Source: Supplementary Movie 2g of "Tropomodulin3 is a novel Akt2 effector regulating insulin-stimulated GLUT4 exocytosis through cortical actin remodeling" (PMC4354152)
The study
The authors use cultured mouse 3T3-L1 adipocytes to study how insulin signalling through the kinase Akt2 relates to the actin cytoskeleton beneath the plasma membrane and to delivery of the glucose transporter GLUT4 to the cell surface.

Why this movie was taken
It is the no-insulin (mock) member of a pair; the companion movie shows an Akt2-knockdown cell given 100 nM insulin. The cell filmed carries a short hairpin RNA against Akt2 and expresses Lifeact-tdTomato, a fluorescent marker of filamentous actin (red). Cells were serum-starved for 2 h and kept at 37 °C. Imaging is by TIRF microscopy (100x objective), which shows only about the lowest 200 nm of the cell, next to the coverslip. Single panel, one channel; images every 15 s for 30 min. No clock or scale bar is visible in the frames supplied. The file has more frames than distinct images, so many are repeats.

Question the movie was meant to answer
Without insulin, what does filamentous actin at the edge and on the underside of an Akt2-knockdown adipocyte do over time?

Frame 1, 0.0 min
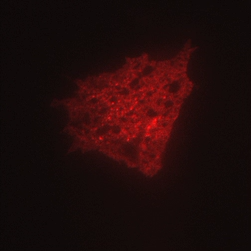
This adipocyte rests on a thin actin cortex, a filament meshwork under the plasma membrane that shapes the cell edge and lies in the path of GLUT4 vesicles arriving to fuse. In adipocytes generally, insulin acts through PI3-kinase to activate Akt2, which releases the brake on GLUT4 vesicle delivery; insulin also remodels cortical actin and can drive membrane ruffling. Here Akt2 is knocked down and no insulin is given, so the movie shows how much the cortex turns over by itself, the baseline for judging the insulin-treated partner.

At the start the serum-starved cell looks quiet at its margin: Lifeact reports no bright actin rim or broad lamellipodium, and concave or nearly straight edges run between pointed corners, probably held by adhesions. The underside carries a fine mesh with few obvious stress fibres, as expected of a differentiated adipocyte. Brighter puncta in the central region are probably small actin patches, perhaps at endocytic or adhesion sites, and one elongated cluster marks denser filaments or closer contact with the glass. The rounded dark gaps are probably where lipid droplets exclude the cortex or the membrane lifts beyond TIRF reach. One frame cannot show which structures are turning over.

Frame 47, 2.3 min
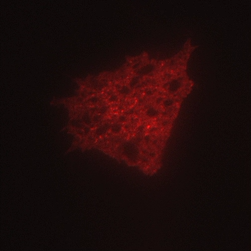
The resting cortex keeps turning over while the cell's footprint stays put. Over about two minutes the margin neither advances nor retracts appreciably: the same corners and concave edges persist, with no Lifeact-rich rim or ruffle, so protrusion and retraction are either balanced or both weak without insulin.

On the underside, many individual puncta dim, appear or rearrange within tens of seconds, yet the central region stays rich in them. That fits local assembly and disassembly of short-lived actin patches, though small vertical movements of the membrane could add to the flicker. The elongated cluster loosens, tightens again, then shrinks to mainly one bright spot, so it was not a stable bundle; whether it will re-form is open. The whole underside is about 15% dimmer, but more than half of that falls in a single 15 s step, so it is probably a focus or illumination change rather than actin loss or bleaching; the cluster loses more than the cell does, so its shrinkage is real.

Most rounded gaps keep their places as the mesh around them changes, which supports fixed obstacles such as lipid droplets. One near the upper margin widens, perhaps as the mesh beside it thins or the membrane lifts.

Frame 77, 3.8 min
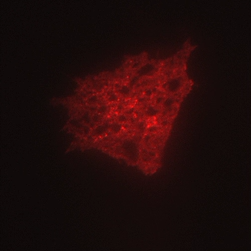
The cortex is rebuilding actin at a site it had just cleared, which answers the question left open earlier: the cluster, down to mainly one bright spot, begins to re-form within about 15 s, is close to its former contrast by about 3.0 min, and at 3.8 min is a broader, multi-lobed patch in nearly the same place. This return suggests a local hot spot where filament nucleation, perhaps by Arp2/3, repeatedly outpaces disassembly, though closer membrane contact with the glass could also raise the Lifeact signal. Because it happens without insulin and with Akt2 depleted, such local remodelling probably needs little Akt2 activity.

Elsewhere, puncta keep exchanging in the central region and in a short row near the lower margin. The gap just above the cluster narrows and one near the upper margin partly fills in, so some gaps are changeable thin spots or lifted membrane rather than fixed obstacles. The cell edge still holds its corners and forms no ruffle.

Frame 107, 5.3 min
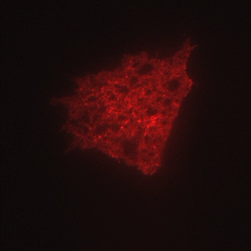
The cortex is now spreading out the actin hot spot it had rebuilt. The compact, multi-lobed cluster draws out into a slanted streak by about 4.5 min and is at its least distinct at about 5.0 min; at 5.3 min it is a set of finer strands and spots, still at its site. The site holds about the same share of the cell's Lifeact signal throughout, so loosening of existing filaments fits better than net disassembly. The central puncta also become less prominent, leaving a more even mesh; part of that may be a slight focus change.

Not all puncta turn over at the same speed. One left of the cluster and a few in the row near the lower margin keep their places for over a minute, though the row is reduced mainly to one bright spot at the end. These longer-lived sites may be adhesion-linked or slow endocytic structures.

Below the upper margin, a gap opens by 4.5 min and persists, while a neighbouring one broadens, so the mesh is thinning or the membrane lifting there. The footprint holds, with no ruffle: remodelling remains local.

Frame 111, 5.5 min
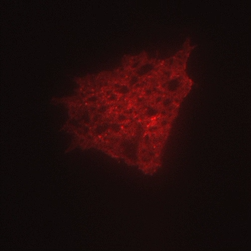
The actin hot spot is tightening again rather than continuing to spread. Within a single 15 s step, its loose strands and spots gather into a denser slanted patch at the same site. The brightest part of the patch barely dims while the whole underside loses about 14% of its signal, but the patch as a whole dims with the rest and keeps the same share of the cell's Lifeact. The same amount of filament therefore seems packed into a smaller area, which favours regrouping of existing filaments, perhaps by myosin, over net new assembly; Lifeact alone cannot prove it. The loosening before 5.3 min was therefore brief, more a fluctuation than a shutdown. The dimming elsewhere is nearly uniform, so it more likely reflects focus or illumination than actin loss.

Turnover is uneven close by. The punctum just left of the patch fades sharply, while one farther left and one in the lower row keep their places. A small gap opens just beneath the patch, and a dark strip extends up from the large gap near the lower margin, where the mesh is thinning or the membrane is lifting. The footprint is unchanged, with no ruffle.

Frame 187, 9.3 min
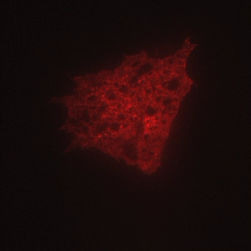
The cortex is keeping one actin-rich site going while replacing its internal arrangement. The slanted patch loosens by about 6 to 7 min, regathers into a compact, multi-lobed cluster by 7.4 to 8.0 min, narrows, then broadens again into a mainly upright patch at 9.3 min. It never clears in these frames, so "recurring" now looks less apt than a persistent site with changing contents. Repeated local nucleation could sustain it, perhaps with myosin regrouping filaments, though shifting contact with the glass remains possible.

Puncta differ in lifetime: the bright one left of the patch fades after about 6 min, whereas one in the lower row remains detectable throughout, consistent with a more stable attachment or a slow patch. The larger gaps keep their places as their borders change, favouring lasting obstacles or raised membrane.

The footprint is nearly unchanged, with only slight reshaping of its pointed tips and no ruffle. Without insulin, this Akt2-depleted cell still remodels its underside locally without organising protrusion at its edge.

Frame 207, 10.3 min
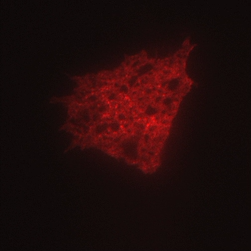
The cortex is rearranging its persistent actin-rich site again and laying mesh back into the thinned zone beside it. The upright patch narrows by about 9.5 min, spreads loosely at 9.8 to 9.9 min, regathers into a dense, lobed cluster at 10.0 min, then loosens into a slanting group of spots at 10.3 min. This fits continued local assembly and disassembly, probably with some filament regrouping. The dark strip left of the patch, reaching up from the large gap, largely fills in, so it was thinned cortex or lifted membrane rather than a fixed obstacle. A thin, straight streak also lies near the lower corner, roughly along the straight edge, until about 9.9 min and is then lost; it is probably a short-lived filament bundle in a cortex otherwise poor in them.

The long-lived punctum in the lower row fades from about 9.9 min and is barely distinguishable at 10.3 min, so my earlier suggestion of a stable attachment is weakened; a slow, finite-lived patch now fits better. Another punctum, nearer the patch, persists.

The whole mesh looks brighter and crisper, probably from focus, so it does not show a cell-wide gain in actin. The edge keeps its footprint without ruffling.

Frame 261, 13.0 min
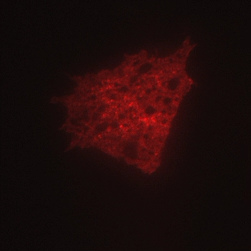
The cortex is adding actin to its persistent site while changing its arrangement. The loose, slanting spots at 10.3 min gather into a dense upright patch by 10.8 min, which strengthens to about 11.4 min and loosens at about 11.9 min. It then regathers into a dense, two-lobed patch at 12.8 min, among the most concentrated states so far, before easing into a sideways row of spots that reaches toward the cell centre by 13.0 min. Over the interval the site's share of the cell's Lifeact signal rises by nearly a tenth even as the underside dims, which points to a real local gain; local nucleation probably drives it, perhaps with myosin pulling filaments into new alignments.

In the lower row, a punctum brightens at 10.8 min, weakens, then shows again from 12.1 min at the same place. If this is the site I described as fading, it is a recurring one rather than a single patch with a finite life. Closer to the centre, a group of puncta strengthens as the neighbouring gap narrows, so mesh is probably returning there, whereas the rounded gaps toward the straight edge barely change.

The broad dimming after 11.6 min is probably focus or illumination. The footprint holds without ruffling.

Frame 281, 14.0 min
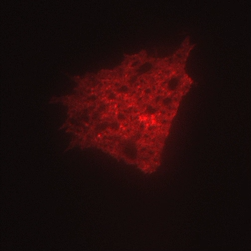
The cortex is concentrating filaments again at its persistent actin-rich site. The sideways row of spots gathers into an upright patch by 13.3 min, sends strands back toward the cell centre by 13.5 to 13.7 min, and becomes a dense, two-lobed cluster by 14.0 min. The sideways spread at 13.0 min was therefore another brief arrangement. Local nucleation, perhaps with myosin regrouping filaments, could produce this. Much of the final brightening is shared by the whole underside, so it is probably partly focus.

Nearby sites behave independently: the bright central group above the lower row fades while the outer punctum of that row strengthens in place, which supports a recurring site. The gap just above the cluster shrinks and small gaps near the lower corner become indistinct as mesh or membrane contact probably returns. The large gap near the lower margin remains, and one near the upper margin becomes more distinct.

Actin spots also brighten at the lower corner from about 13.5 min, but that corner does not advance and no ruffle forms.

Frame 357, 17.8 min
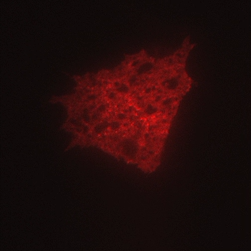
The cortex is spreading actin out from its persistent site into the neighbouring mesh. The two-lobed cluster thins to a sideways row by 15.2 min, regathers into a broad, dense patch at about 15.8 min, then loosens into short strands by 17.8 min, with the site's share of the cell's Lifeact falling by about a tenth. Spots also appear between it and the straight edge from about 15.8 min, and by the end a loose band of puncta runs from the cell centre toward the site. Filaments assembling at several nearby places, or myosin redistributing existing ones, could produce this. The underside as a whole is brighter around 15.8 to 17.0 min, which may be focus, but the mesh beside the straight edge gains more than the rest.

The gap just above the site, which had shrunk, reopens, and gaps above the lower row become sharper, so the return of mesh there was temporary, although better focus may add contrast. The outer punctum of the lower row stays in place but weakens, and the spots at the lower corner fade, while small spots gather on the margin beneath the large lower gap by 17.5 min. The straight edge does not advance or ruffle despite the actin beside it, so this remodelling is still not coupled to protrusion.

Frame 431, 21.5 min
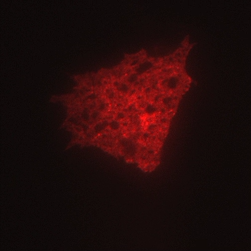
The cortex draws its actin back into the persistent site after the wider spread at 17.8 min, so that spread was brief. By 18.4 min the band from the cell centre and the spots beside the straight edge have faded, while the site tightens into a small cluster. It loosens into a sideways streak by 19.7 min, then builds over about a minute into a dense, wedge-shaped patch at 20.9 min, which broadens by 21.5 min. The patch strengthens before the whole underside brightens, so focus alone does not explain it; local nucleation, perhaps with myosin gathering filaments, probably does.

The outer punctum of the lower row weakens around 20.2 to 20.9 min and returns in place as a short streak, again a recurring site. The gap just above the patch stays open throughout, so actin builds up beside it without closing it. Small spots appear at the straight edge and lower corner by the end, but neither advances or ruffles: remodelling without insulin remains local.

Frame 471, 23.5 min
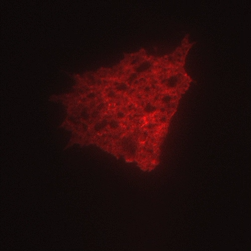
The cortex is loosening its persistent actin-rich site again while filaments build up in the mesh between that site and the lower corner. The wedge flattens into a sideways row by 22.1 min, tightens at 22.5 min, shrinks, regathers into a dense upright cluster at 23.1 min, then opens into short strands by 23.5 min. A short streak below it is distinct from 22.9 min and holds its place, and the mesh beside the straight edge strengthens at the end. The rest of the underside dims meanwhile, so focus alone does not explain this gain. Assembly at several neighbouring places, or myosin redistributing filaments, could.

The margin beneath the large lower gap now carries a short, continuous Lifeact-rich strip, about a tenth stronger relative to the rest of the cell than at 21.5 min. It lies next to the lower corner, where spots also brighten, yet neither stretch advances or ruffles. This is the first local rim in the cell, so filaments can gather at the edge without insulin, but here they do not produce protrusion; they may anchor or tension the edge.

The central puncta that brightened at 21.9 min mostly fade, leaving a small group nearer the opposite side, and the outer punctum of the lower row weakens again. The gap above the site stays open.

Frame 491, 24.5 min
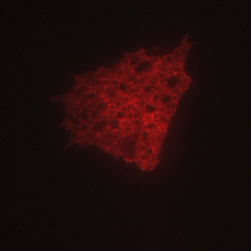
The cortex is dismantling the dense patch at its persistent actin-rich site, leaving it closer to the surrounding mesh than in most earlier frames. The cluster opens into separate spots by 23.9 min, holds briefly as an upright streak at 24.0 min with a second spot toward the straight edge, then breaks into weak, scattered puncta by 24.5 min. Disassembly, or spreading of filaments, probably outpaces nucleation there. The underside dims somewhat, but puncta in the cell centre stay distinct or strengthen, so focus alone does not explain the loss.

The short streak below the site, which I described as holding its place, is gone by 24.0 min, and small gaps appear there and near the lower corner, where mesh has thinned or membrane lifted. The gap above the site stays open even as the adjoining actin disperses, which favours a lasting obstacle or raised membrane. Spots at the lower corner fade without retraction, and the footprint holds with no ruffle.

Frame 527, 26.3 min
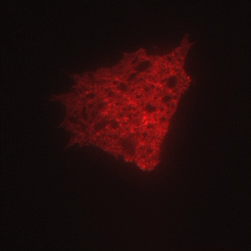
The cortex only partly restores its persistent actin-rich site after the near-dispersal at 24.5 min. Spots gather weakly by 25.1 min, spread toward the straight edge by 25.4 min, then form slanted strands by 26.0 min and an upright patch with short strands by 26.3 min. The whole underside brightens by about a sixth from 25.8 to 26.3 min, probably through focus, and this accounts for most of the patch's apparent recovery: relative to the rest of the cell it gains only about 4% over the interval and stays well below the dense wedge of 20.9 min. The site therefore survives, and the new strand pattern suggests local filament regrouping or modest nucleation, but it now concentrates much less actin than before.

The distinct central puncta meanwhile blend into a more even mesh. Small gaps near the lower corner mostly fill, while an elongated gap opens below the upper margin, so the cortex is regaining mesh or glass contact in one place and losing it in another. The gap above the site persists, again favouring a lasting obstacle or raised membrane. The marginal strip beneath the large lower gap remains, and actin strengthens at the lower corner without clear advance; no ruffle forms.

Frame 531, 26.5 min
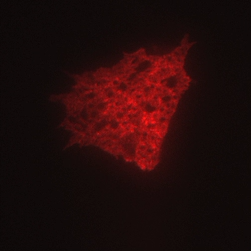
The cortex is spreading its persistent actin-rich site sideways again. In a single 15 s step, the upright patch with slanted strands becomes a broader cluster of separate bright spots reaching a little toward the straight edge. The whole underside brightens by about a tenth in the same step, probably through focus, and the patch brightens by the same proportion, so this is rearrangement rather than net gain or loss. Filaments may be assembling beside the older strands as those come apart, or myosin may be pulling them into new groupings; at this interval the two cannot be told apart.

Mesh or membrane contact returns just beneath the site, where a small gap fills in, while small gaps become clearer near the lower corner and in the cell centre, perhaps helped by the sharper focus. These openings therefore change within seconds, unlike the larger gap above the site and those below the upper margin, which stay in place. The footprint holds and no ruffle forms, so this fast remodelling remains confined to the underside.

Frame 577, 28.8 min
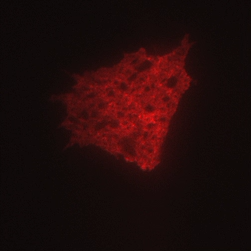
The cortex shuffles the actin at its persistent site without changing how much is there. The broad cluster extends toward the lower corner at 27.2 min, forms a block of spots by 27.6 min, and flattens into a sideways row just under the gap above it by 28.8 min. Relative to the rest of the cell the site stays within a few per cent throughout, well below its earlier peaks, so filament regrouping, or balanced assembly and disassembly, fits better than a true cycle of loss and rebuilding.

The largest change is shared by the whole underside, which brightens to about 27.5 min and then dims by some 13%. The rise and fall together point to focus or membrane height, not to actin gain followed by bleaching. A gap opens directly beneath the row where patch actin had been, so mesh has probably thinned there. The large gap near the lower margin also becomes less sharply bounded toward the cell centre.

The lower corner and the strip of margin beside it stay actin-rich, while the corners and straight edge hold with no ruffle: nearly 29 min without insulin has brought continual basal turnover but no organised protrusion. Whether Akt2 loss alters that turnover cannot be judged without a control cell.

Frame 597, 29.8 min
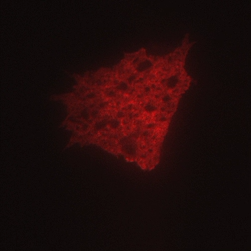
The cortex softens its persistent actin-rich site as the recording nears its end, without clearing it. The sideways row gathers into a broader patch under the gap above it by 29.3 min, narrows by 29.6 min, then becomes diffuse, weak spots by 29.8 min, its brightest part having lost about 8% relative to the rest of the cell. Disassembly or spreading probably outweighs nucleation there. The whole underside dims too, but only back to near its level at the start of the movie, so focus is likelier than bleaching, and the lost contrast within the patch is better evidence than its brightness.

The central mesh keeps its contrast as it dims, so its puncta are not clearly being lost. The outer site of the lower row shows at about 29.3 min and stays weakly visible, again a recurring site. The gap above the patch and the larger ones below the upper margin stay in place, favouring lasting obstacles or raised membrane, while the large lower gap regains a clearer border.

Corners and straight edge hold without ruffling. Over nearly 30 min without insulin, this Akt2-depleted cell has kept remodelling its underside locally, with no organised protrusion.

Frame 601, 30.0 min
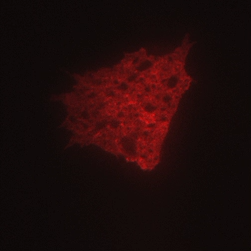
The cortex gathers actin back into its persistent site in the last distinct step, so the softening at 29.8 min was another brief low point. The diffuse spots there become a denser, slanted cluster of short strands between the gap above and a small gap below, while the mesh beside the straight edge gains no brightness. Focus alone therefore does not explain the gain; local nucleation, perhaps with myosin gathering filaments, probably does.

In the lower row, the outer site shows again as a short slanted streak, and the two neighbouring gaps blur as mesh or glass contact probably returns. The large lower gap becomes more sharply bounded, and the larger gaps near the upper margin stay in place.

Spots strengthen at the lower corner without advance, and no ruffle forms. The recording ends with this unstimulated, Akt2-depleted cell still remodelling its underside within a nearly fixed footprint. Only comparison with the insulin-treated partner and with cells retaining Akt2 can show what insulin or Akt2 adds.

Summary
The unstimulated adipocyte keeps a thin cortical actin meshwork under its plasma membrane, probably by continual filament assembly and disassembly, while its outline stays almost fixed: the footprint changes by only a few per cent in 30 min, and a small shift shared by the whole cell is probably drift rather than migration. At 0 min Lifeact reports fine mesh, bright central puncta and one dense patch near the straight edge. That patch is the most active site: it shrinks at 2.3 min, regains its contrast by about 3 min, gains actin to 14 min, spreads into neighbouring mesh by 17.8 min, and forms its densest wedge at 20.9 min. After 24 min it nearly disperses and then stays much less concentrated to the end, although strands keep regrouping there. Local nucleation, perhaps with myosin, could produce this; changing membrane contact with the glass could contribute. From about 18 to 23 min a short strip of margin beneath the large lower gap, with the lower corner next to it, becomes richer in actin and remains so. Several large gaps persist, probably over lipid droplets or raised membrane. Whole-cell brightness swings up and down by about a fifth and ends near its starting level, so it reflects focus or membrane height more than actin content or bleaching.

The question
Without insulin, filamentous actin on the underside of this Akt2-knockdown cell remodels continually but locally, while the edge forms no ruffle or broad protrusion; only one short strip near the lower corner becomes a lasting, static rim. The movie answers this descriptive question clearly for one cell at this resolution. The 0.0, 17.8 and 30.0 min frames show the stable outline; 20.9, 24.5 and 26.3 min show the patch at its densest, nearly dispersed and only partly restored; 23.5 and 30.0 min show the strip. It answers only partly how the actin changes, since Lifeact in TIRF cannot separate assembly, filament movement and membrane height, and ruffles above the glass would be missed.

The other movies place it, with one cell each. The unstimulated control cell also keeps its outline, with narrow bright edges at its corners, and its underside pattern turns over at a similar rate, so this cell shows no obvious basal defect. The insulin-treated control builds bright, lasting rims and dense filament swirls within about 10 to 25 min. The insulin-treated Akt2-knockdown cell is a different cell with a bright-edged lobe from its first frame; that rim brightens until about 9 min and then falls back. This fits a need for Akt2 in the sustained response, but cannot prove it.

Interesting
1. One patch repeatedly loses and regains actin beside a lasting gap, then loses much of its prominence after about 24 min. It may be a nucleation or contractile site under local feedback. I am confident of the changes, unsure why. Arp2/3, formin or myosin II inhibition, with a membrane marker to check height, would test this.

2. Bright central puncta become fewer over the movie although overall brightness does not fall. The unstimulated control cell loses its puncta in the same way, so Akt2 loss is probably not the cause. Prolonged starvation, a decline in endocytic or caveola-associated actin, or light exposure could be. Focus-locked imaging with clathrin or caveolin markers, lower light doses and different starvation times would help.

3. The lower corner and the margin beside it gain about a quarter in actin relative to the cell from about 18 min, without advancing. Adhesion or membrane tension may hold them, or the actin may be contractile rather than protrusive. I am confident of the enrichment, unsure of the cause. Paxillin and myosin imaging with a tension probe would help distinguish these.

